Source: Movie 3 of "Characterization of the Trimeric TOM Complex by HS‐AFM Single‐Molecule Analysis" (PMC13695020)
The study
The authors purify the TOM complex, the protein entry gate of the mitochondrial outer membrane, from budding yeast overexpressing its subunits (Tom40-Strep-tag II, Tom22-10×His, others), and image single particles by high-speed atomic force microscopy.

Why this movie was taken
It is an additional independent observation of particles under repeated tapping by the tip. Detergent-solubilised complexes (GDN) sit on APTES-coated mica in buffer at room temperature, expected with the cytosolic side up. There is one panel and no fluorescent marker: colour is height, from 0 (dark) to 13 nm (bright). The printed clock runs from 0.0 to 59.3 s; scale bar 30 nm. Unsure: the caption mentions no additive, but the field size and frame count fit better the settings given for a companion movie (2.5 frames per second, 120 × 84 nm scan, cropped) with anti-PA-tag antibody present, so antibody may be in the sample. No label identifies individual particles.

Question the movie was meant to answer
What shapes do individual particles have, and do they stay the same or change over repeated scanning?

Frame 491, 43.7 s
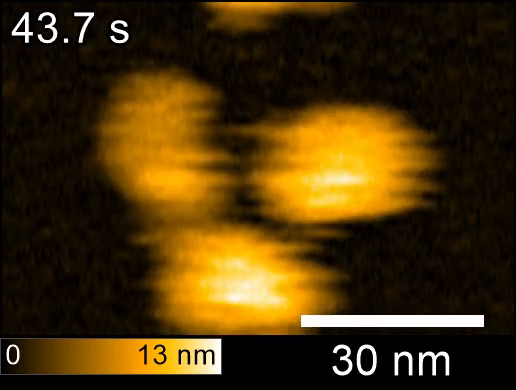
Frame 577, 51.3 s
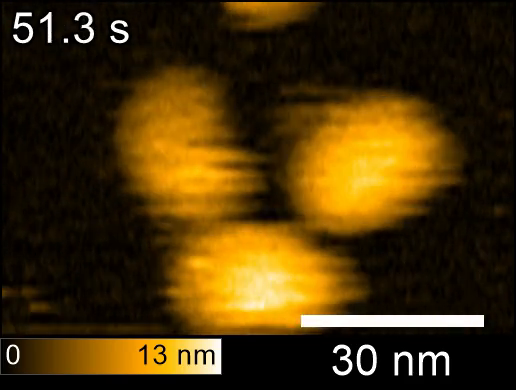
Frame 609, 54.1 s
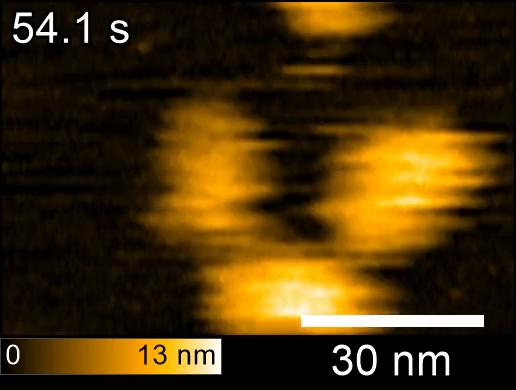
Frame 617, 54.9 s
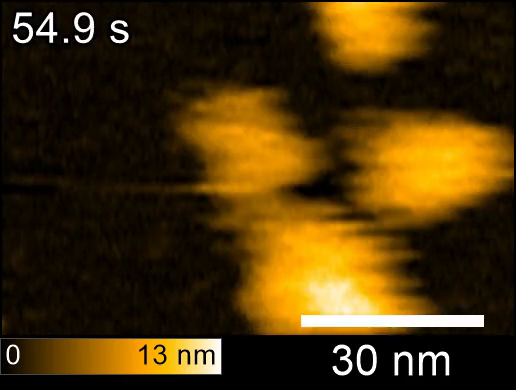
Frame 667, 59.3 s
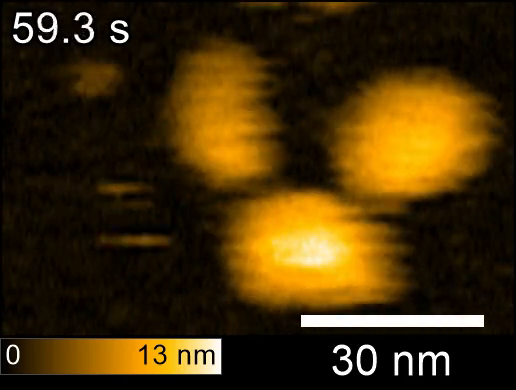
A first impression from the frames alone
Central complex probably sheds a subunit-sized piece, with footprint roughly balanced and height unchanged. Seen: from about 55 s the complex thins. A small body (about 14 by 11 nm, about 6 nm high) appears beside it at 56.9 s, stands apart by 58.1 s and is gone by 59.3 s. The complex's footprint falls from about 365 to 260 nm2; the small body's is about 115 nm2. The right-hand footprint falls only about a tenth and the lower particle's hardly at all. Known: yeast TOM exists as dimers and trimers that interconvert. Inference: loss of one unit sideways, such as trimer to dimer plus monomer, fits better than tilting because height stays near 7-8 nm. No barrel is resolved, and a passing molecule or antibody could mimic it.

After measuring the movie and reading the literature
TOM particle shrinks; small piece later appears beside
One of three trackable import-gate particles lost about a fifth to a quarter of its size while a microscope tip tapped it, and about three seconds later a small body of about the missing size lay beside it; this is probably the trimer break-up for which the authors captioned the movie, although the piece was never seen coming off.

The evidence is one event, in one of three trackable particles, and its key step was not seen: nobody can watch the piece come off. The central particle shrinks in streaky, drifting scans at 53.7-54.1 s; a small body is first visible at 56.9 s. In the four scans at 55.3-56.5 s the summed volume is low and no body is visible; it rises when the body appears.

The TOM complex is the protein gate of the mitochondrial outer membrane. Here detergent-held particles on mica are tapped by a tip every 0.40 s. The shrinkage itself is real. Footprint goes from 413±17 to 330±19 nm2 and volume from 2068±145 to 1474±107 nm3 in the last four scans. None of 130 earlier four-scan windows is as small. Relative to the right neighbour none of 107 is as low, but for volume the margin is narrow (0.546 against an earlier minimum of 0.565). Part of the fall is shared: the right neighbour loses 14% of volume, the lower about 5%. Height falls too, about 0.9 nm, so the claim of unchanged height is wrong.

The body is resolved alone in four scans. In the clearest it has 373-435 nm3 and is 5.4-6.0 nm high. The corrected loss is about 300-500 nm3, so amounts roughly agree. It is at or just under the size of single lobes in Movie 4, but only about 22% of the sum, not a third.

Splitting into lobes or pieces is seen by eye in 3 of 3 other dissociation movies. Volume accounting was tried in two: roughly balanced in Movie 2, with one piece at the frame edge, and clearly unbalanced in Movie 4. As a control, the TOM particle in Movie 5 measures 348 nm2 in 28 scans with an isolated small body and 364 nm2 in 14 without. Passing bodies there do not cause a fall of this size.

I favour loss of one unit, about 0.65, with chance arrival the main rival. Cause, stoichiometry and identity of the body are untested: force was not varied and nothing is labelled.

It is not new. The authors caption this movie as trimer dissociation into a dimer and a monomer, attribute it to repeated tapping, and separate it from physiological trimer-dimer exchange, so the first reader's link to that exchange is not supported. Figures 2 and S2 were not available. The movie's cadence matches the listed antibody setting rather than S2A's, so antibody cannot be excluded.

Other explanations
1. Chance arrival of a free fragment or antibody after material was lost unseen, about 0.23. For: the gap and the volume rise when the body appears; the movie's cadence is 2.5 scans/s, listed for antibody panel S2B, not the 1.43 listed for S2A; occasional streaks elsewhere (movie sheets). Against: size and position match; only one other isolated body (34 nm2, 16 s) in the automatic census before 53.7 s, which misses bodies touching particles or the edge.

2. Loss of something other than a Tom40 unit (receptor, detergent, unfolded part), about 0.07. For: small fraction, lower height, short stay. Against: near the lobe size in Movie 4.

3. Imaging change or tilting without loss, about 0.05. For: neighbours shrink and lower; onset in streaky drifting scans; neighbour-normalised volume only slightly below its earlier minimum (0.546 against 0.565). Against: the central loss is clearly larger, outlasts the drift, and a real separate body is seen.

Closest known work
Nearest, opened: PMC13695020 (source). Same phenomenon and same movie by caption. Left over: only a rough volume balance and the delay between shrinkage and the body, from one event; neither is a new finding. It cites Araiso et al. 2019 for earlier HS-AFM suggesting trimers tend to fall into dimers and monomers (not found, not opened).
PMC8041818 (opened in passages): human dimer and trimer cryo-EM with a dimer-trimer conversion model; static structures.
PMC9114391 (opened in passages): TOM core complex as a dimer in membranes; finds a trimeric functional pore inconsistent with its data and reversible disassembly improbable; no tapping tip.
PMC7522991 and PMC10823521 (not opened, abstracts): dimeric human TOM core; HS-AFM of nucleosome disassembly.

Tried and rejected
- Line pitch, to decide between S2A and S2B settings: only broad peaks or codec periods, no conclusion.
- Strict volume conservation as proof: rejected; neighbours change 5-14% and Movie 4 does not balance.
- Tracking of the lower particle before about 34 s: invalid (tracker jumped to the central particle), not used.
- Tip sharpening alone: not favoured, losses unequal.
- Correction to my first draft: the last-four-scan mean does not include the 57.7 s scan with the merged body.

